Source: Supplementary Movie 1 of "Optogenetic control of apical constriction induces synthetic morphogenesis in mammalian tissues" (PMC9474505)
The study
The authors build a light-controlled, two-part version of Shroom3, a regulator of apical cell shape, and test it in mammalian epithelia and organoids. One part (GFP-NShroom3-iLID) carries the actin-binding domain; the other (SspB-mCherry-CShroom3) carries the ROCK-binding domain. Blue light changes iLID so that it can bind SspB.

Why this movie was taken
It is a single-cell test of the tool in a monolayer of MDCK (dog kidney epithelial) cells stably expressing both parts. The red signal is taken to be SspB-mCherry-CShroom3; the GFP part is not shown. The view is probably a confocal apical slice. The white polygon marks the area stimulated with a 488 nm laser; in the matching experiments it was drawn as the cell's initial apical area. After 20 min the microscope was stopped for less than 1 min to set more stimulation cycles. Single panel after a title card; time is printed in minutes, 43 min in the last usable frame. Scale bar 10 µm.

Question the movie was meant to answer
When one cell is illuminated, what happens, if anything, to the distribution of the mCherry-labelled part and to the outlines of that cell and its neighbours over time?

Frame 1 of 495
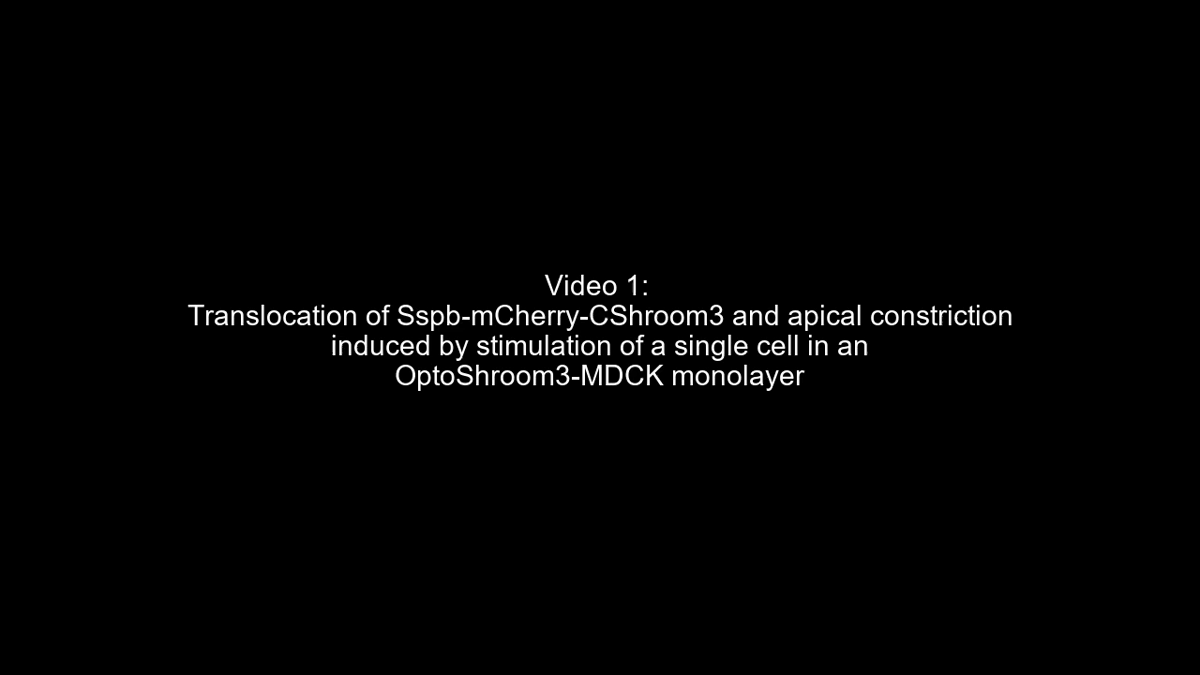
MDCK cells form a polarised kidney epithelium in which each cell's apical surface is ringed by junctions and an actomyosin belt that holds it under tension against its neighbours. Shroom3 is known from other work to bind apical actin through its N-terminal half and to recruit ROCK through its C-terminal half; ROCK then raises myosin II activity, and the belt tightens so that the apex narrows. Here those two jobs are split. GFP-NShroom3-iLID should sit on actin, while SspB-mCherry-CShroom3, the part we follow, should stay largely cytosolic until blue light opens iLID and exposes its SspB-binding site. Binding would bring the ROCK-binding half to the actin network, probably within seconds to a minute, whereas contraction, which needs myosin activation and must pull on neighbours, should take minutes.

Stimulating one cell tests whether that local recruitment is enough to shrink its apex, with surrounding cells as unstimulated controls that must also stretch or shift to fill the space.

No cells are visible yet: this frame is a title card, which announces translocation and apical constriction. That is the authors' conclusion, so the resting mCherry distribution and the starting cell outlines still have to be read from the first images.

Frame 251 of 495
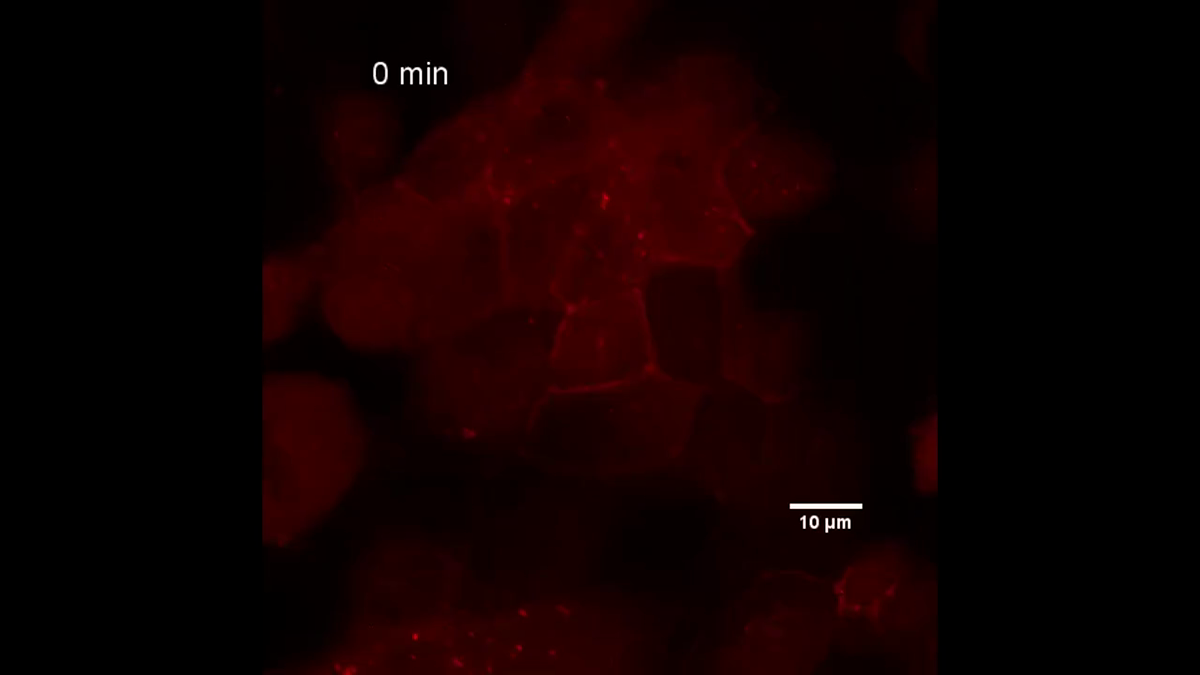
At rest, SspB-mCherry-CShroom3 is mostly spread through the cytoplasm, as expected if little of it is held on actin, but it is not purely cytosolic. A four-sided cell near the centre of the cluster, roughly 10–13 µm across, already carries a faint rim along its junctions, strongest at its corners and along one edge. A few neighbouring contacts show the same, so my "largely cytosolic" expectation needs that qualification. The rim could reflect some dark-state iLID–SspB binding, stray activation, or CShroom3 binding to junctional partners such as ROCK; this image cannot separate them.

Haze differs from cell to cell, probably through uneven expression and apices lying at different heights. The bright puncta may be aggregates or vesicles.

This is the 0 min reference, with no stimulation polygon shown, so the target is not yet identified. Recruitment must appear as a gain in junctional or apical signal above this rim, and constriction as shrinkage from these outlines.

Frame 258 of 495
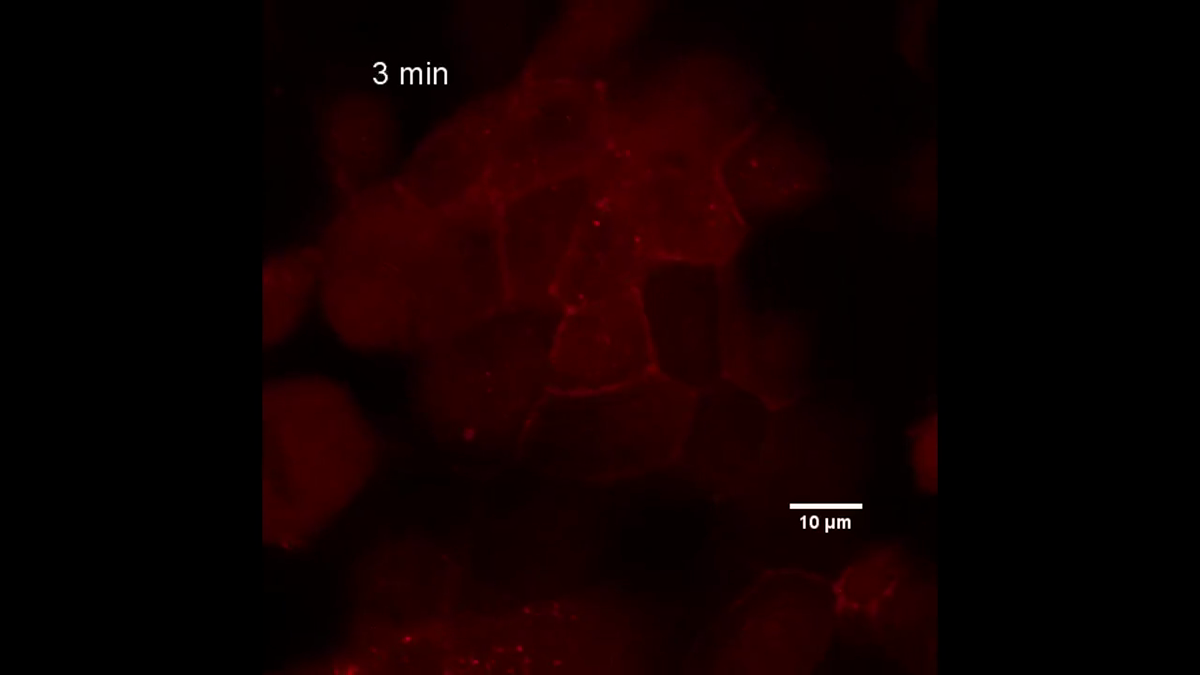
The epithelium holds steady through these first 3 min, with neither SspB-mCherry-CShroom3 recruitment nor apical constriction. The four-sided central cell keeps its faint junctional rim, cytoplasmic haze and corner positions, so its contractile belt and its neighbours' pull are probably still close to balance.

Several neighbouring contacts look crisper at 3 min, notably on the far side of the cluster and below the dark cell beside the central one. This appears mostly in the latest image, across several cells at once and without matching loss of cytoplasmic haze, so a slight change in focal height or apical shape is likelier than light-driven binding. The puncta shift and come and go, as mobile vesicles or aggregates would.

No stimulation polygon has appeared, so this is probably a pre-stimulation baseline. If so, the weak rim is a stable resting state in this cell, and imaging mCherry alone is not visibly driving the switch.

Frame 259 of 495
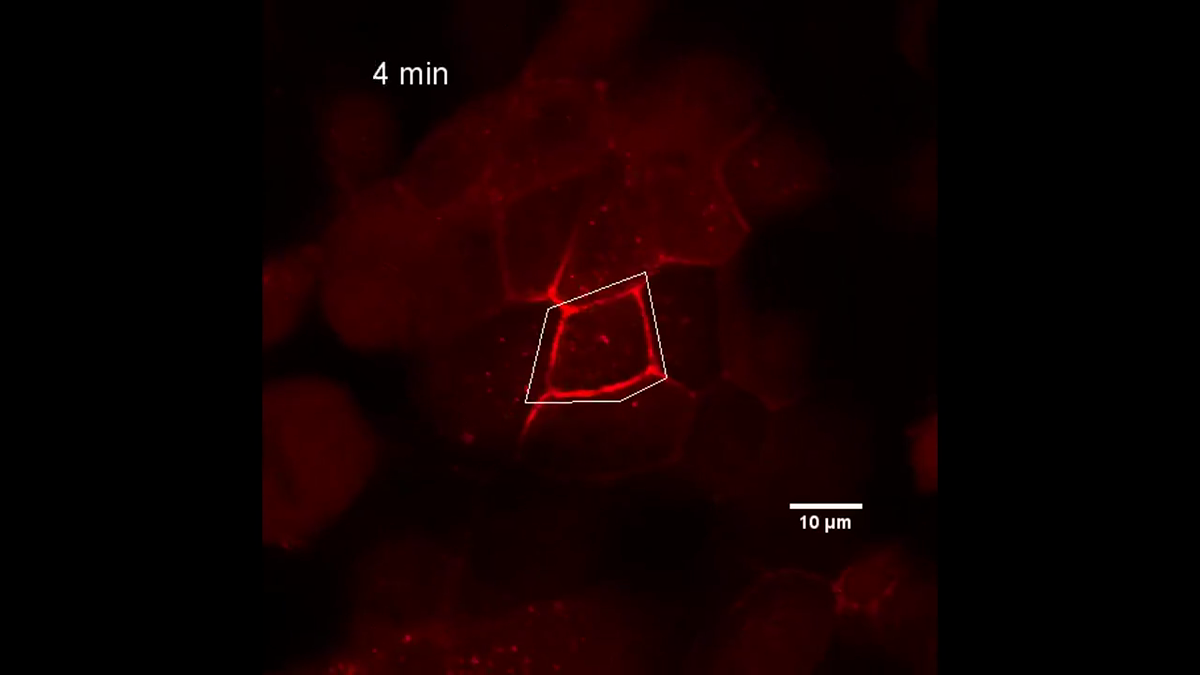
The illuminated cell has now recruited SspB-mCherry-CShroom3 to its junctions: within one interval of about a minute its faint rim becomes a strong, continuous belt, two to three times brighter than before and strongest along the lower edge and at the corners. Its interior haze does not measurably fall, although it looks dark beside the belt, and the total signal of the cell in this slice rises by about half. The recruited protein therefore probably comes largely from cytoplasm above or below the slice, with blur from the belt perhaps hiding a small local loss. Lit iLID is probably capturing SspB on junctional actin bound by NShroom3.

Contacts radiating from the corners also brighten beyond the polygon, and small puncta brighten in the target and adjoining cells. The upper neighbour loses about a quarter of its haze at the end away from the light while its near side brightens. That pattern suggests that its own pool is moving too, through scattered light or diffusing lit iLID. Cells farther away keep their levels, so neither focus nor bleaching explains this.

The apex has not clearly constricted. Its corners nearly match those at 3 min, so recruitment precedes any visible shape change.

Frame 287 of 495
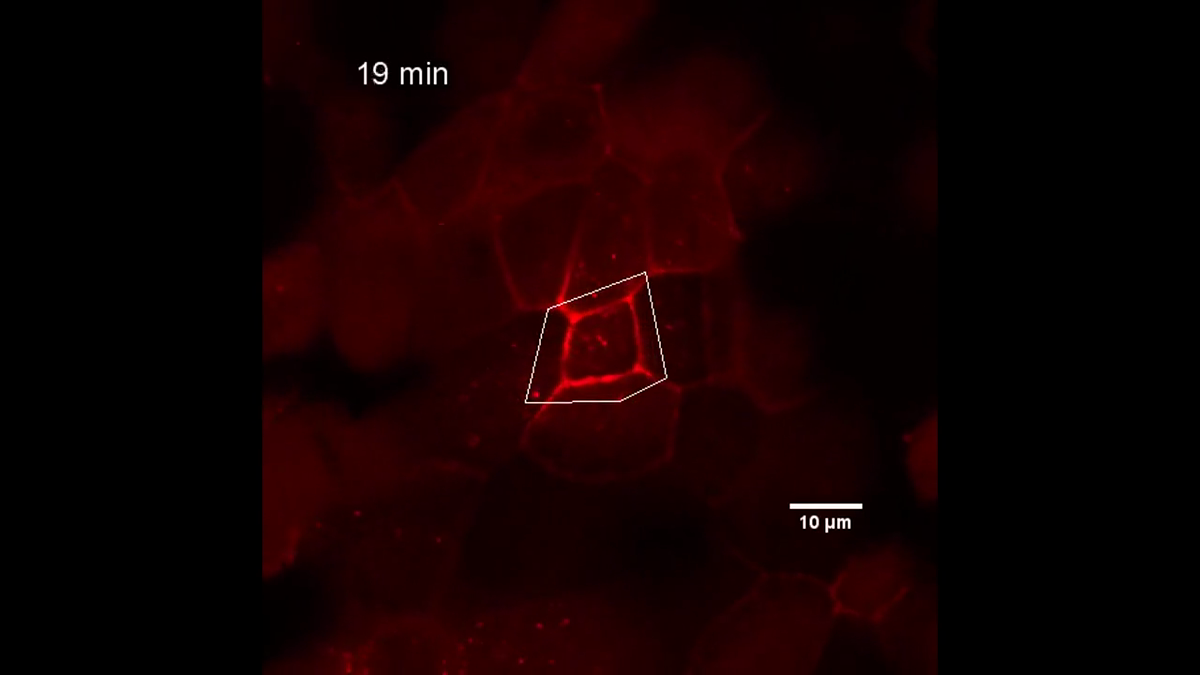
The illuminated cell is now constricting its apex: between 4 and 19 min its junctional outline shrinks from about 150 to 93 µm², a loss of nearly 40%. Constriction starts with little lag, reaching about 6% by 6 min and 20% by 9 min, and then proceeds steadily. The side where the lower edge meets the far-left neighbour leads, with the opposite side moving in clearly only from about 12 min. SspB-mCherry-CShroom3 was already strong on the belt at 4 min and stays there, so recruitment leads and shrinkage follows. Probably the tethered ROCK-binding half keeps myosin II active, and the slow step is force working against neighbours rather than binding. Neither ROCK nor myosin is imaged.

The neighbours stay attached: the cell below extends its upper border inward, contacts radiating from the corners follow, and the far border of the right-hand neighbour moves about 2 µm toward the target. Several distant outlines sharpen, suggesting focal or height drift, but no comparable shrinkage appears in them, so drift alone is unlikely to explain it. As the apex retreats within the fixed polygon, more neighbouring membrane is illuminated, so some neighbour contribution remains possible.

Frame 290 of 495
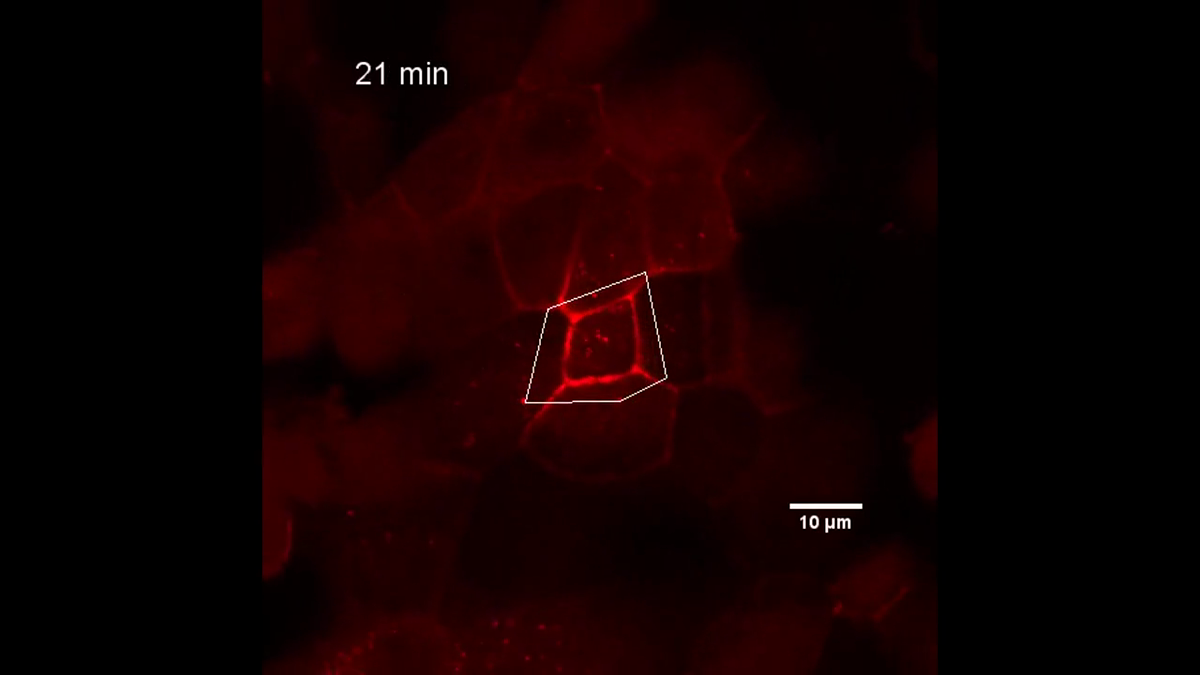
The illuminated cell briefly lets go of much of its SspB-mCherry-CShroom3 and then recaptures it. At 20 min, matching the reported pause in stimulation, the junctional belt loses roughly two thirds to four fifths of its signal above background, leaving a thin, broken rim; by 21 min the strong belt is back. The target's haze stays level and its total signal in the slice drops, so the released protein probably spreads into cytoplasm outside this thin slice. Distant contacts do not follow this cycle, so focal drift is an unlikely cause. iLID reverts in tens of seconds in other cells [PMC10393062], which fits release in the dark and rebinding when light returned. Recruitment is therefore reversible and needs continued light.

The apex keeps its constricted outline throughout. Active myosin, or a belt already remodelled to the shorter length, probably outlasts the tether; a lapse this short cannot say whether the cell would eventually relax.

Contacts radiating from the corners dim and recover too. The far end of the upper neighbour gains haze in the dark and loses it again, supporting recruitment of that cell's own pool. The central puncta mostly dim and rebrighten, so some hold light-dependent protein.

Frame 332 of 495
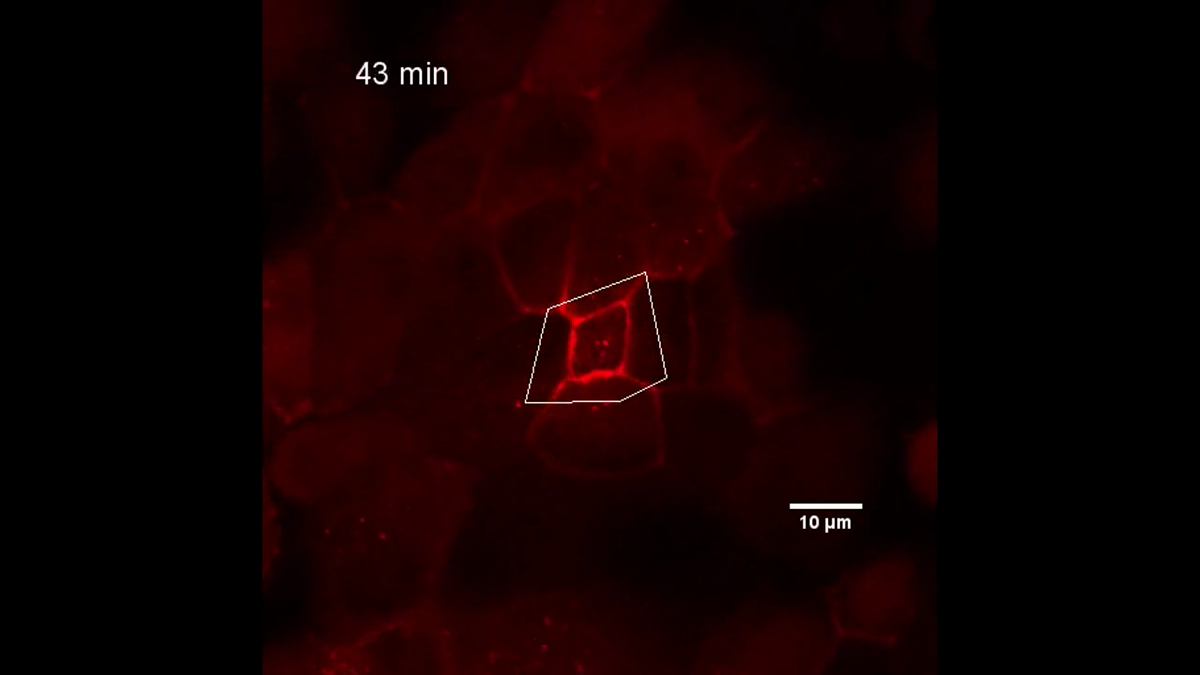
The illuminated cell resumes constriction only after a stall, then reaches a plateau. Its apex stays near 92–94 µm² until about 25 min, shrinks to about 65 µm² by 39 min, a further 30%, and then holds that size to 43 min. During the stall it narrows slightly in one direction and lengthens by roughly half a micrometre in the other. SspB-mCherry-CShroom3 is back on the belt throughout, so recruitment alone does not set the rate. The stall may reflect contractility lost during the pause and slowly rebuilt; the plateau may reflect resistance from stretched neighbours or a crowded apex. The movie measures none of these.

The edge facing the right-hand neighbour moves in most, about 1.5 µm. That neighbour's far border shifts about 2 µm toward the target, while the next cell out widens because its own outer edge moves much less. The cell below draws in its right border and stays attached. This supports real pulling.

Far to the left, a dark gap closes and cells change appearance mainly between 19 and 25 min, so a change in focus or tissue height may contribute to the stall.

At 43 min the apex is small but not closed. Four flat minutes suggest a balance, though not a proven limit.

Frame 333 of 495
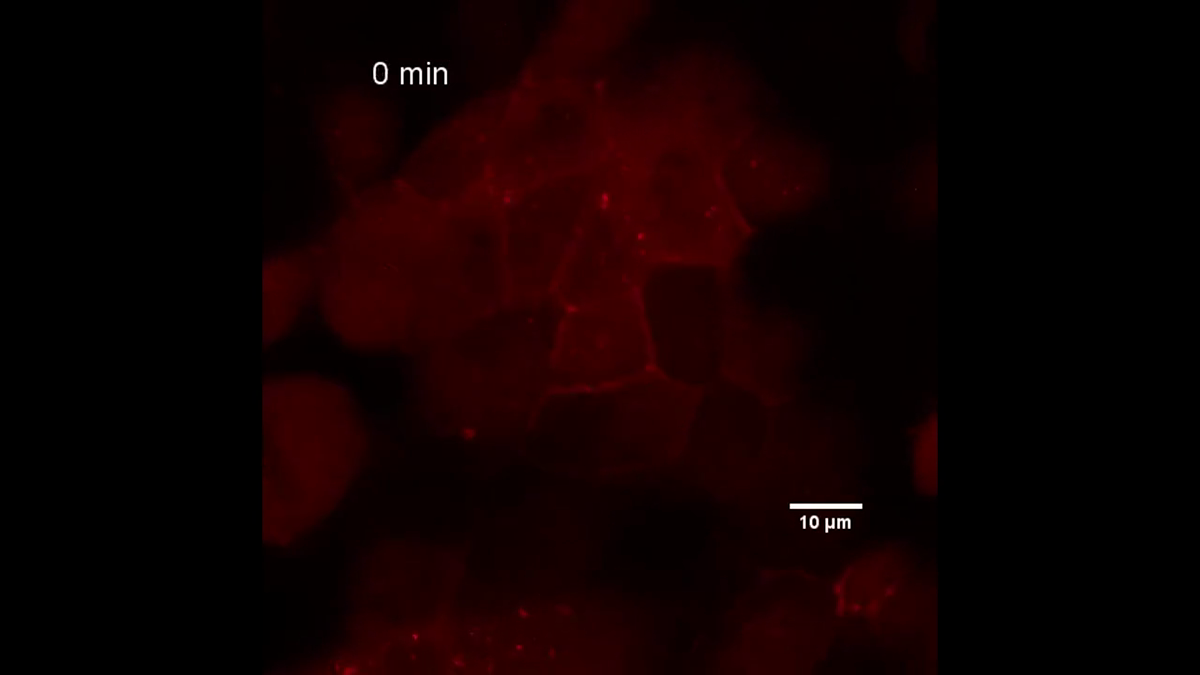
The epithelium has not relaxed here: the clock returns to 0 min and the polygon vanishes, so the movie is replaying the resting monolayer. The return of the wide apex and weak SspB-mCherry-CShroom3 rim says nothing about recovery after light.

The restart does allow a direct comparison. The target apex falls from roughly 12–13 by 12 µm at rest to about 8 by 9 µm at 43 min, a loss of slightly over half its area, while its faint, uneven rim becomes a strong belt. Its interior haze is no dimmer than at rest, so the belt has not visibly emptied the cytoplasm in this slice; in a smaller apex, blur from the belt and apical protein may add to the interior signal. The right-hand neighbour's borders shift 3–4 µm toward the target while its width falls only by about a tenth, and the cell below narrows, so neighbours are pulled along as well as stretched.

Rounded, hazy cells to the left at rest look different by the end, showing that focal plane or tissue height also changed. This makes the area loss approximate, but drift would not explain such local junctional enrichment.

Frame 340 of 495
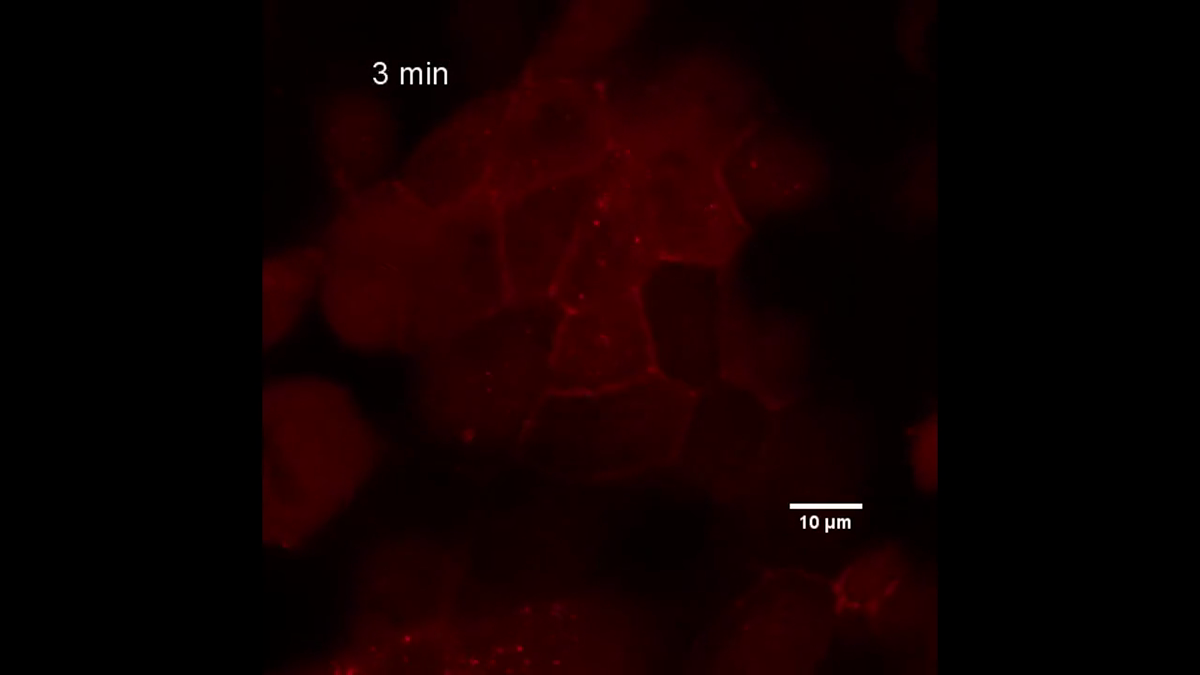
The epithelium is again at its resting balance, because this is the replay of the same pre-stimulation minutes and not a second cell or a recovery. The target cell keeps its corners, wide apex and cytoplasmic SspB-mCherry-CShroom3 haze, so its belt and its neighbours' pull stay close to equal until light arrives.

The second pass does refine one point. Contacts hold nearly steady until the last image at 3 min, when those of several cells sharpen together, most clearly the sides of the cell below the target, while small puncta appear in the neighbours. Such an abrupt, multi-cell change, with no loss of haze in the target, supports my earlier reading of a shift in focus or tissue height, perhaps with a short gap before stimulation was set up. Stray 488 nm light is less likely but not excluded. This sharper image is therefore the fairer baseline for judging recruitment at 4 min.

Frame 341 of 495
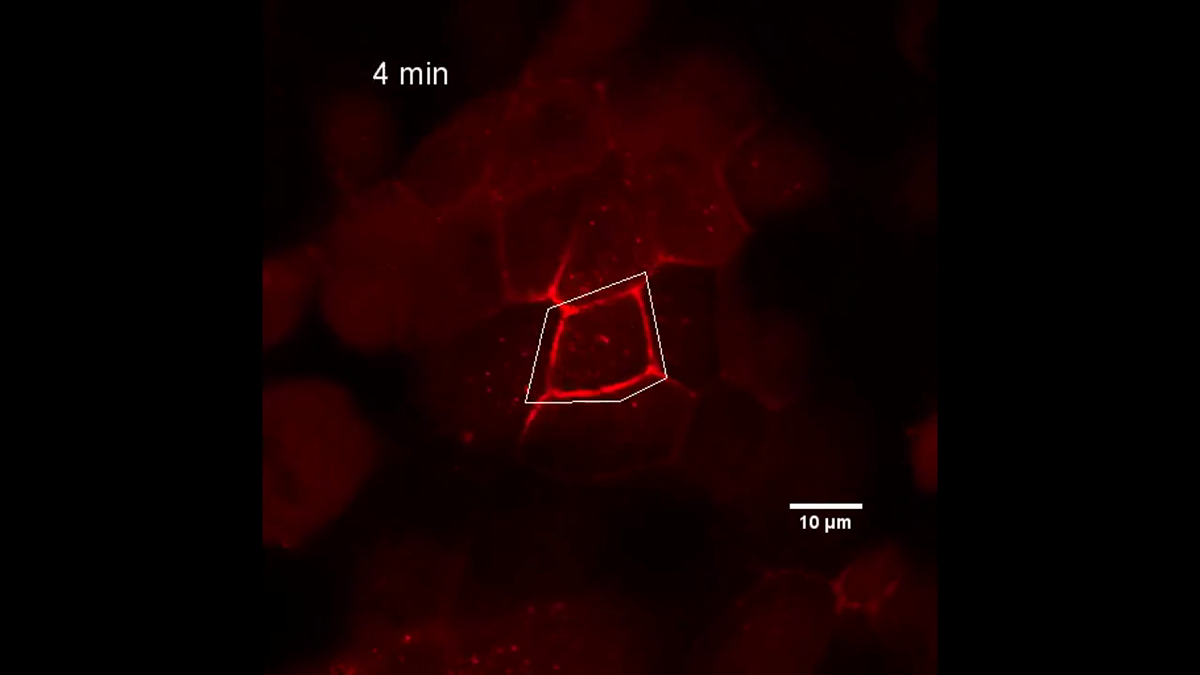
The illuminated cell again gathers SspB-mCherry-CShroom3 at its junctions within about a minute. This is the replayed 4 min event, not a second response. Measured against the sharper 3 min baseline, the gain is real: the upper edge, barely visible before, becomes a distinct junction and the other edges strengthen, the lower one most. Interior haze stays level, so the slice shows the gain at junctions but not the pool that supplies it. All four corners stay in place, so binding precedes measurable constriction.

The replay helps with whose protein is recruited. The right-hand neighbour was very dim, yet their shared edge brightens strongly, so most of that protein probably comes from the target. The upper neighbour, however, loses haze at its far end while its near side and the contact leading away from the target's corner brighten, most strongly near the polygon. That supports recruitment of its own pool by scattered light or diffusing lit iLID. Activation is therefore local but probably not confined to one cell, and later shortening of shared junctions could include neighbours' contractility.

